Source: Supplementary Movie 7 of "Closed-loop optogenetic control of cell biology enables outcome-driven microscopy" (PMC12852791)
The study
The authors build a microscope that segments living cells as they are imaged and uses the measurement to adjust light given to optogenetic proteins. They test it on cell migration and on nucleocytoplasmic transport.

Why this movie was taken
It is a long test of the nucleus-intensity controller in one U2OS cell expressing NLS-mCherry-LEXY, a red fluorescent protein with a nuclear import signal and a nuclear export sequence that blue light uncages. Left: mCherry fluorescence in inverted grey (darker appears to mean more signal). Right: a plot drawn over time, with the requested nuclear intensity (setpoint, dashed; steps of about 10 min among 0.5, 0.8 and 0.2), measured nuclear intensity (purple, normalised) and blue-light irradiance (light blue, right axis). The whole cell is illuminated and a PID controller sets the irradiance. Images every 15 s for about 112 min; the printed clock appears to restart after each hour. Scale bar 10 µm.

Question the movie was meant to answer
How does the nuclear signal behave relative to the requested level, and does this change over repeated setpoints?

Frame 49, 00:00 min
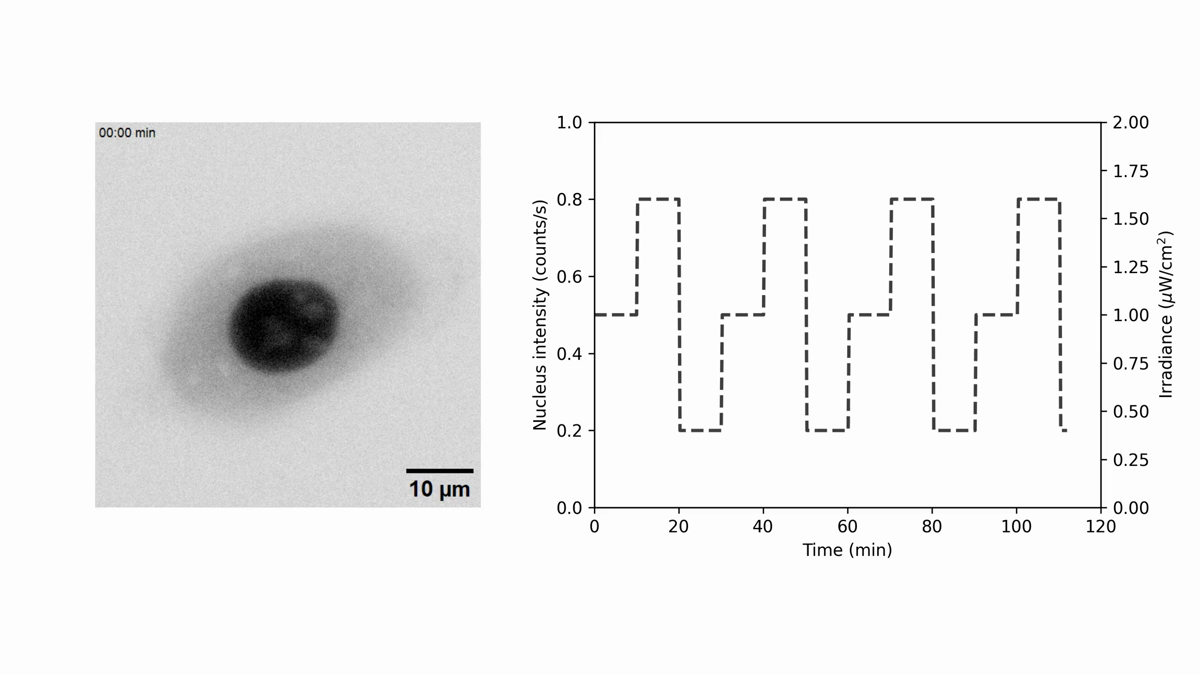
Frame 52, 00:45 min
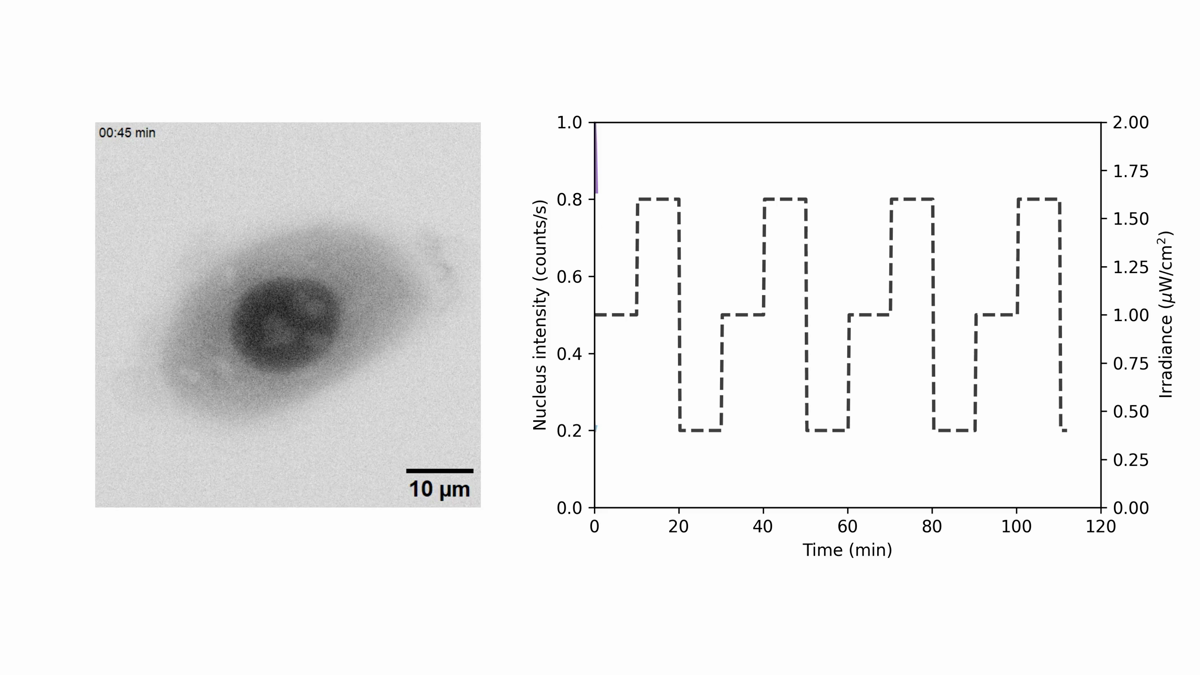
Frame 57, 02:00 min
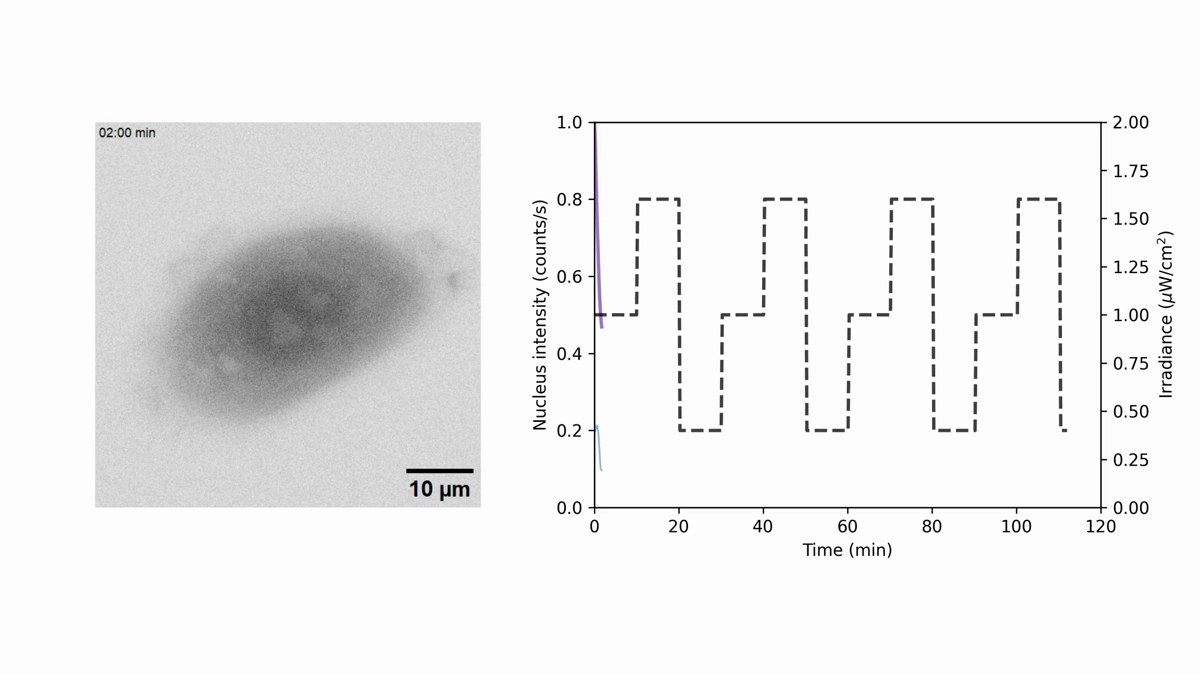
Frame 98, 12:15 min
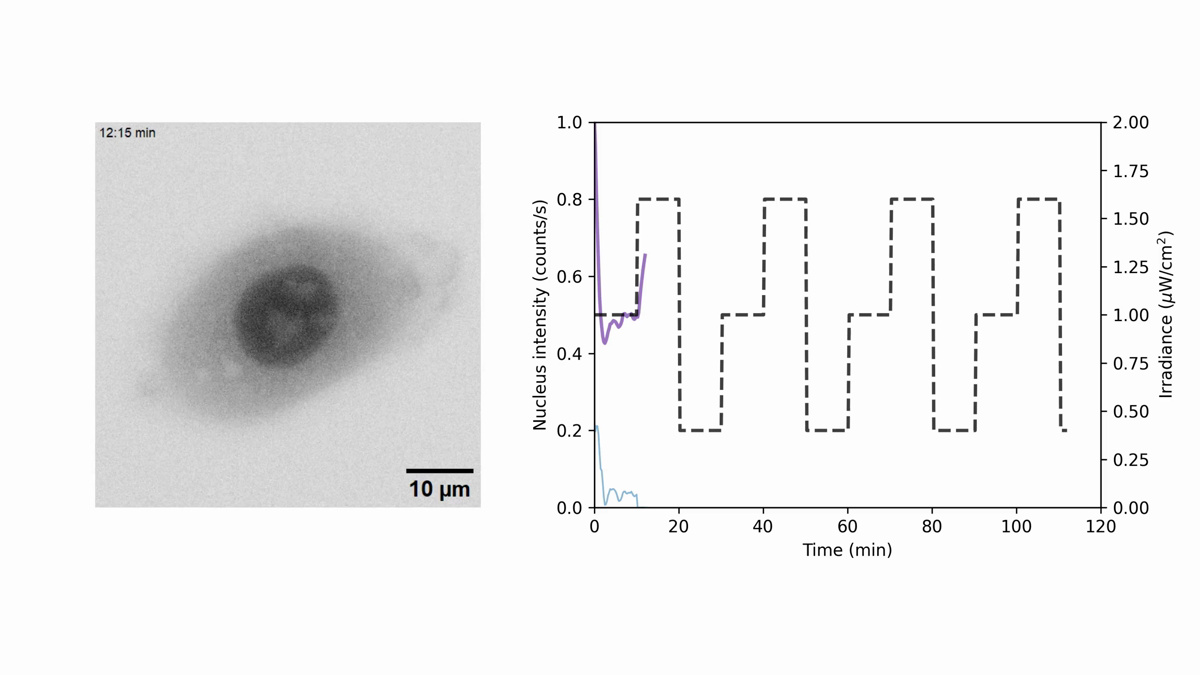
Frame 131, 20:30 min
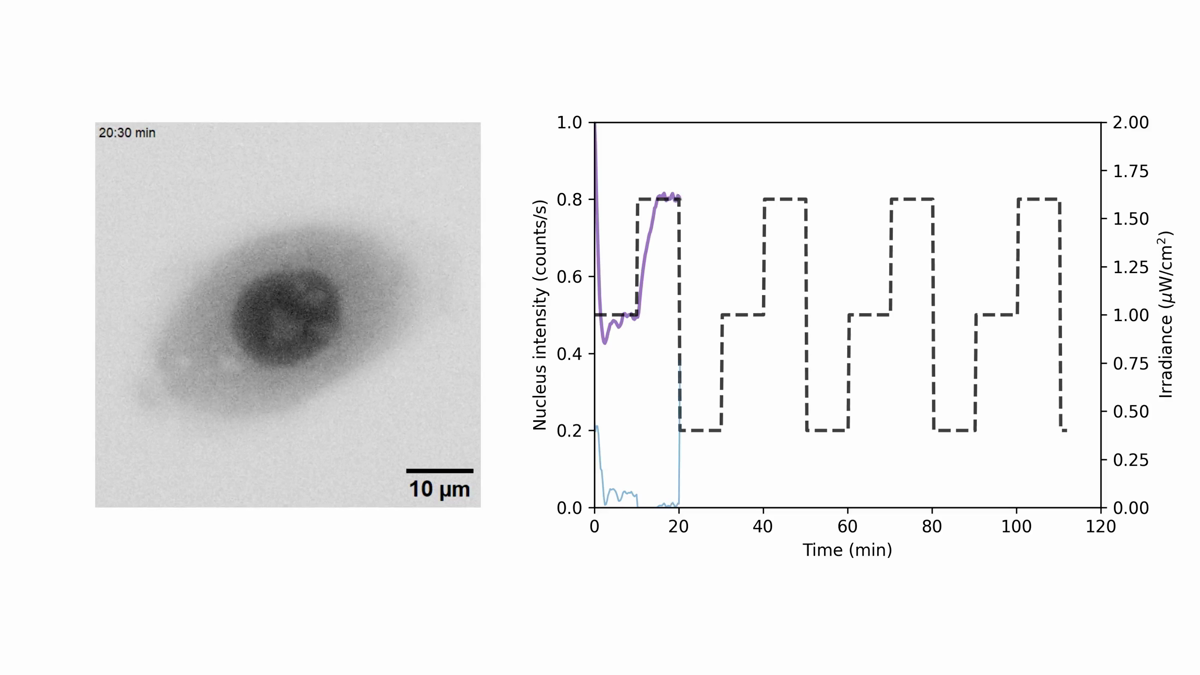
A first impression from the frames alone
The plotted light dose looks far too small to uncage the number of reporter molecules that leave the nucleus. Seen: irradiance is labelled in µW/cm², at most about 2, yet the nucleus loses about 0.11 to 0.15 of its normalised level per 15 s, and about 0.12 per 15 s in the first export at about 0.4. Established, with approximate textbook values: LOV2 flavin absorbs about 12,000 per M per cm near 450 nm, so its cross-section is about 5e-17 cm². At 2 µW/cm² (about 4.5e12 photons per cm² per s), each LOV2 absorbs roughly 2e-4 photons per s, or about 0.3% of molecules in 15 s even at perfect yield. Inference: each exported molecule must have its own export signal uncaged, so downstream gain cannot fill a gap of tens-fold. Read as mW/cm², the same numbers would give partial activation at 0.07, about half at a few tenths and near saturation at 2, which resembles the behaviour here. Likely explanations are a unit or calibration-plane mismatch or averaging of a brighter exposure. Less likely are extra blue exposure from imaging or unusual leakiness of the dark export signal. The other axis is labelled counts/s although its values are normalised, so the labels may not be literal. This matters to anyone reusing these doses.

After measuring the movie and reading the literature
Stated light dose cannot explain protein export
In this one cell the blue-light level printed on the movie could be absorbed by at most about 2% of the reporter molecules, yet about 60% of the nuclear signal leaves in two minutes, so the printed dose is almost certainly too low, although why was not tested.

Not tested first: nobody here measured light at the sample, and the meter's area setting is unknown. The discrepancy is measured; its cause is inferred.

LEXY acts one molecule at a time. A protein's own LOV2 flavin must absorb blue light before its export signal is exposed, so light-driven nuclear loss cannot exceed the fraction of molecules that caught a photon. That makes the movie's light axis testable.

Seen. The axis reads µW/cm², 0-2. In one cell, 5 of 5 exports break the ceiling (the last is cut short). In the complete later exports nuclear signal falls from about 162 to 62 grey levels in about two minutes, a 61-62% loss, while the plotted dose could excite at most 1.9% of molecules. The first export loses 45% against 0.43%. Background is steady and whole-cell signal nearly conserved, so protein moves rather than bleaches. The rate shortfall is about 90- to 300-fold, larger than the 'tens-fold' first suggested.

Controls. The nucleus refills under the same imaging when plotted light is near zero, arguing against stray blue or leak. True time-averaging does not help, because the photon count is unchanged.

Model. The authors' mean light constants, read per second per µW/cm², exceed flavin absorption about 160- and 6,600-fold; capped, the nucleus stays at 0.989 or more. Correlation alone is a poor judge (0.97 uncapped, 0.90 capped); amplitude separates them. A free light scale fits best near 1000x, tolerably from 300x to 3000x, with several rates at their bounds.

Against. Other movies agree only in direction. Movie 6: 3 of 3 runs lose about 38-44% against a ceiling of 13-22%. Movie 8, on a second microscope: 6 of 6 readable cells lose 16-43% against at most 8.5%. These force only a few-fold error, so the large factor rests on one cell. Movie 2 cannot be tested.

Inferred cause. Methods cite a photodiode and console with 'built-in irradiance calibration', peaking near 235 µW/cm². Dividing by a roughly 1 cm² detector instead of a field a few hundred micrometres wide would give about 2,000-fold; these sizes are from memory or assumed. A unit slip would look the same, and filter errors could explain a smaller factor.

Print. Fig. 3f and Supp. Figs 3, 5 and 9 use the same unit without comment. The nearest paper, PMC7547724, finds LOV2 exporters need roughly mW/cm². New here is only the conflict between this paper's doses and that physics. Relative doses and control results stand; absolute doses should be recalibrated before reuse.

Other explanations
1. Plain unit typo (mW written as µW). For: numerically almost the same. Against: µW/cm² recurs in text, figures, calibration, supplement and all four movies examined. About 15%.
2. Other calibration slip (neutral-density filter or 10/90 splitter). OD 0.5-1.4 gives 3-25x; with the splitter up to about 200x. Movies 6 and 8 alone would be satisfied by this. About 12%.
3. Time averaging of brighter pulses (first reader). A true average keeps the photon count, so the ceiling is unchanged; only a wrong average works. About 3%.
4. Extra blue from imaging. Against: the nucleus refills to 0.8 with plotted light near zero under the same imaging, and steady nuclear level orders with plotted light. About 2%.
5. Leaky dark export signal. It cannot produce a light-triggered fall; the capped model already contains the authors' dark rate and stays at 0.989. About 1%.
6. Downstream gain or unusually light-sensitive LEXY. Each exported molecule needs its own exposed signal (established mechanism); calibrated LOV2 exporters are far less sensitive. About 2%.

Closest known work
Nearest: PMC7547724 (opened in passages). Same: LOV2 nuclear export with photon-calibrated doses; sensitivities about 160-190 µmol/m² for cyan-tagged optoNES and about 1,260-1,620 for less sensitive constructs; ED50 about 6 and 29-58 µmol/m² per flash at about 4 Hz (roughly 0.6 and 3-6 mW/cm², my conversion). It checks µW/cm² for 1 s every 7.5 s extremely low and predicts under 3% adduct even for the sensitised tag. Differs: other construct and wavelength; says nothing of this paper. What is left as new: only that this paper's printed dose conflicts with such calibrations and with flavin absorption.
PMC4748110 (opened in passages): original LEXY, about 0.5 mW/cm² (my conversion from 20 µmol/m²/s), 5 s on/15 s off; sensitivity threshold not tested there.
PMC13225215 (opened in passages): LOV2-based LiCre, response still rising from 0 to 12 mW/cm².
PMC8387026 (opened in passages): iLEXY, no usable absolute dose found.
PMC12424725, PMC6240110: search listing only, not opened.

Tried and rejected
Bleaching, focus or display scaling: background constant, whole-cell signal nearly conserved.
Title frames 1-48 and black frame 497 excluded.
Spike clipping at 2 µW/cm²: tips reach 1.95-1.995; a small overshoot is not excluded but cannot close the gap.
First light-scale fit too slow, stopped after one value; replaced by a check.
First Movie 6 digitisation used wrong axis limits and failed segmentation; redone in a check. Movie 6 ceiling range spans the traced mean and the upper edge of the line; nuclear value is a fixed patch at the contour, overlapped by the contour line, and compressed display, so losses are approximate. In Movie 8, cell 1 was hidden under other lines at the start, and the brightest cell's irradiance was used for all cells, which favours the paper.
My earlier wording that Movies 6 and 8 show 'the same mismatch' was too strong: they show the same direction, a few-fold.
A possible mismatch between published PID gains and plotted output was noticed, not pursued.
Searches found no published correction or comment.

